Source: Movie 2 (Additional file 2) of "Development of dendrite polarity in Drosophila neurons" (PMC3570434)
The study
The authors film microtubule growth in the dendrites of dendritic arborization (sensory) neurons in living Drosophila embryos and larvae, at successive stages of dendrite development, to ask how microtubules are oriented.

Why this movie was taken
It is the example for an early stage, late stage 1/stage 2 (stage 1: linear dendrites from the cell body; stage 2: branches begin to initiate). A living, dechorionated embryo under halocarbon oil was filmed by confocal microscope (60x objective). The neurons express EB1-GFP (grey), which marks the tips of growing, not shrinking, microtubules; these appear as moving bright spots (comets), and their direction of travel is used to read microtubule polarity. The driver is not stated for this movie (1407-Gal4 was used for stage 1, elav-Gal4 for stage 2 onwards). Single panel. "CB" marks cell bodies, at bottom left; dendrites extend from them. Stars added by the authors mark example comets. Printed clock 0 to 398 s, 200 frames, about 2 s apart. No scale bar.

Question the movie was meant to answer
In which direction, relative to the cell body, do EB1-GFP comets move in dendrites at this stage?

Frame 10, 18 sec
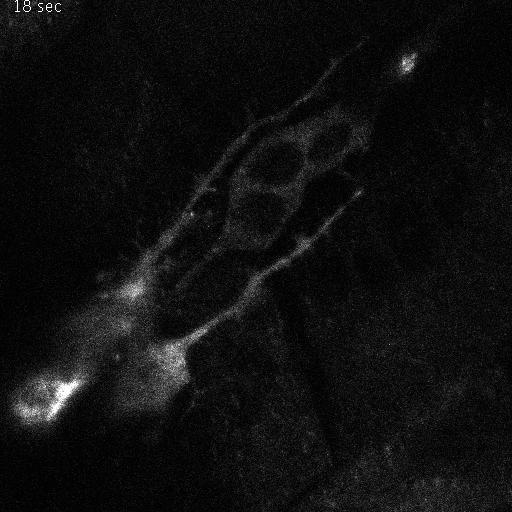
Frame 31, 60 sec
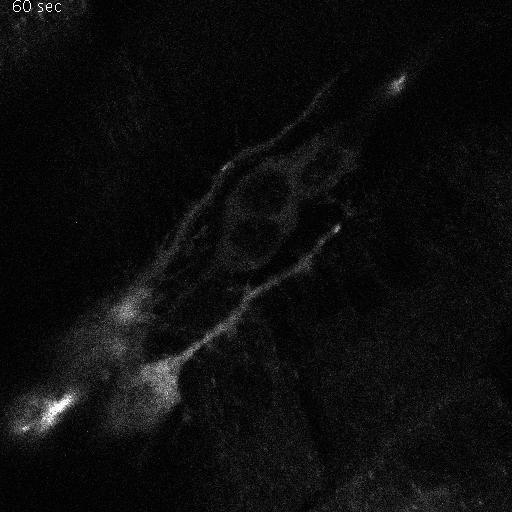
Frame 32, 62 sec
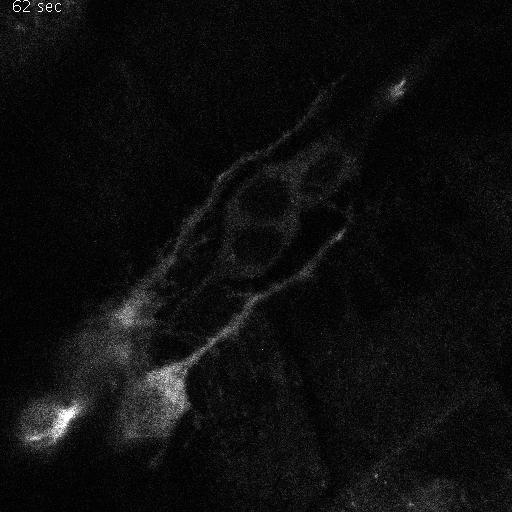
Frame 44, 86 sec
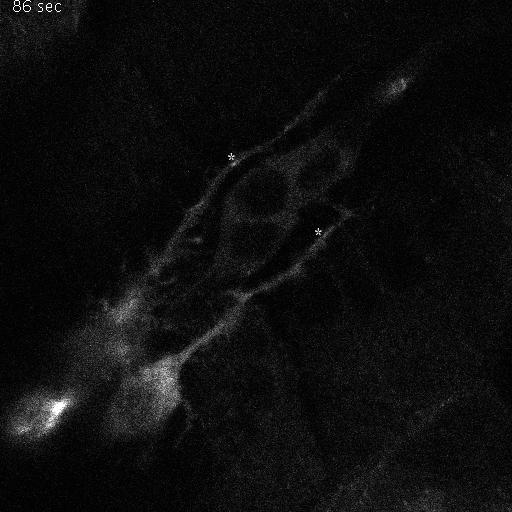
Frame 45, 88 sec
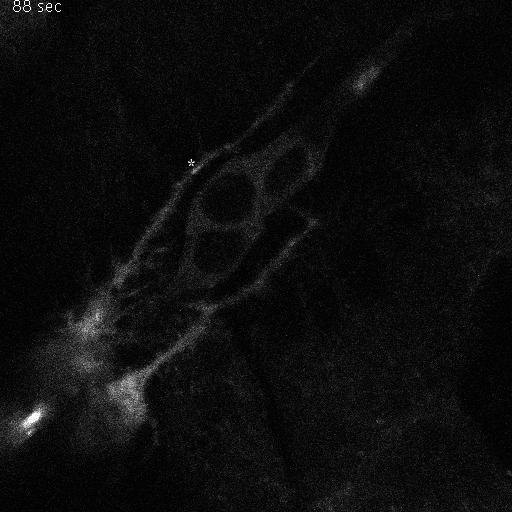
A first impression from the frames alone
Inward-growing microtubules repeatedly begin close to the dendrite's outer end. Seen: two inward EB1-GFP comets are first detected near the thin tip, at about 16 s and 290 s, and then make long runs toward the cell body. Known: a minus-end-out array needs plus ends that start distally. Nucleation near the growing tip has been proposed in worm dendrites. Inference: the embryonic fly dendrite may have a distal site of nucleation or rescue that seeds the later minus-end-out array. Two starts do not establish a site, and existing ends could have resumed growth or come into focus.

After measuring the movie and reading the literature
Some inward-growing microtubules start near dendrite tips
In young fly sensory dendrites, 5 of 12 microtubules seen to start growing toward the cell body did so near the dendrite's outer end, but that is too few and too dependent on visibility to show a special start site, and such tip starts were reported in a related fly neuron in 2020.

The question is whether inward-growing microtubules, the kind that later fill the mature fly dendrite, start near its outer end. The tests that could prove a start site, imaging nucleation proteins or cutting the tip, cannot be run on this movie. The tests that could be run do not settle it.

Kymographs of the two dendrites show clear EB1 comets moving both ways, above a shuffled-frame null. Both flagged comets are real. The first was not seen to start: it is already in the distal dendrite in frames 1-3, so its birth precedes the movie. The second traces back to about 276 s, 27 px (roughly 2 µm) from the tip, but the tissue jerks soon after it appears. Fainter comets also begin near the tip at frames 127-130 and 161. Others clearly begin along the shaft, including the one starred at 86-88 s, which starts about 94 px from the tip.

Over both dendrites, 5 of 12 uncut inward starts lie within 35 px of the tip, against 1.8-2.3 expected (p=0.02-0.06). Stricter start calls remove the excess (2 of 10 within 30 px, p=0.51). A positive control adds a bias: synthetic inward comets in the innermost quarter were mostly missed while outer ones were found more often, all of them when bright. Some of the distal excess may therefore be visibility.

The stage 1 movie repeats the pattern only weakly. In its right dendrite 3 of 5 inward starts are at the tip, in its left 0 of 4, together 3 of 9 (p=0.13). Two of the three appear while the tip is brightening, so they may be existing ends coming into focus; one, at frame 59, starts in steady light. Movie 4 gave no clear tip start, Movies 3 and 7 could not test it, and Movies 5 and 6 were not opened.

What is seen is that some inward comets first appear near the tip and most do not. That a tip site makes them is untested, and EB1 cannot tell new nucleation from regrowth. A distal zone remains the likeliest single cause of the tip starts, at about 45%, with no preferred site close behind.

The source paper counts direction only. The idea is not new: Liang and colleagues reported in 2020, in embryonic class I fly neurons, comets generated near the dendrite tip and moving to the cell body, and showed a growth-cone organiser in worms. A 2026 paper argues for tip-based organisation in class IV fly neurons but could not image tips. At most, a weak instance in dorsal neurons remains. I score it low.

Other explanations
1. No preferred site: starts lie all along the shaft, and distal ones are easier to see. For: 7 of 12 starts are further than 35 px from the tip; strict p=0.28-0.51; synthetic proximal comets are often missed. Against: the borderline excess with looser starts. About 40%.

2. Movie edge, focus or movement reveals existing comets. True for comet 1; possible for comet 2 and for two of three Movie 1 tip starts. Less likely for frames 127-130 and 161: contrast fluctuates over frames 119-159 without a step at these starts. About 25% as the whole account.

3. Outward-growing ends turn back at the tip. For: an outward comet reaches pixel 342 at frame 120 and an inward one appears at about 321 at frame 127; in the lower dendrite opposite tracks overlap near pixel 200 at about frame 120. Against: no turn was resolved; could be chance. About 10%.

4. Rescue of existing minus-end-out microtubules: cannot be separated from nucleation.

These overlap, so the figures need not sum to 1.

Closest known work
PMC7375809 (Liang et al., eLife 2020; opened) is the nearest. Same: EB1-GFP in fly embryonic class I da neurons during early outgrowth; Figure 1 supplement 1D and Video 2 are described as comets 'generated from a region near the tip of the dendrite and moving toward the cell body'. Differs: ventral vpda rather than the dorsal neurons here; mechanism tested in worm PVD. I read text and legend, not the figure.

PMC13739272 (Davies et al., eLife 2026; opened). Same: tip-based organisation argued in fly da neurons. Differs: class IV; comets from tips could not be imaged.

PMC7067398 (branch-point nucleation in fly dendrites; abstract only). Differs: branch points.

Left as new: at most a weak instance in dorsal neurons.

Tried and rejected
A first KS test of inward starts against uniform gave p=0.005 over the whole length and p=0.07 over the outer 70%; rejected because it counted duplicate tracks and ignored run length. The tracker jumped between neighbouring tracks, so starts were cross-checked on the score map. Tracks were merged by hand, so counts are not blind. Frames 62-69, 72-81, 7, 114 and 144 were masked. My earlier reading of Movie 1 as good independent support was dropped after a check: two of three tip starts coincide with the tip brightening. The apparent two-way distal patch in the left dendrite of Movie 1 is also not counted as tip support: its inward start (pixel 180) is about 50 px short of the end. One script failed and was replaced.

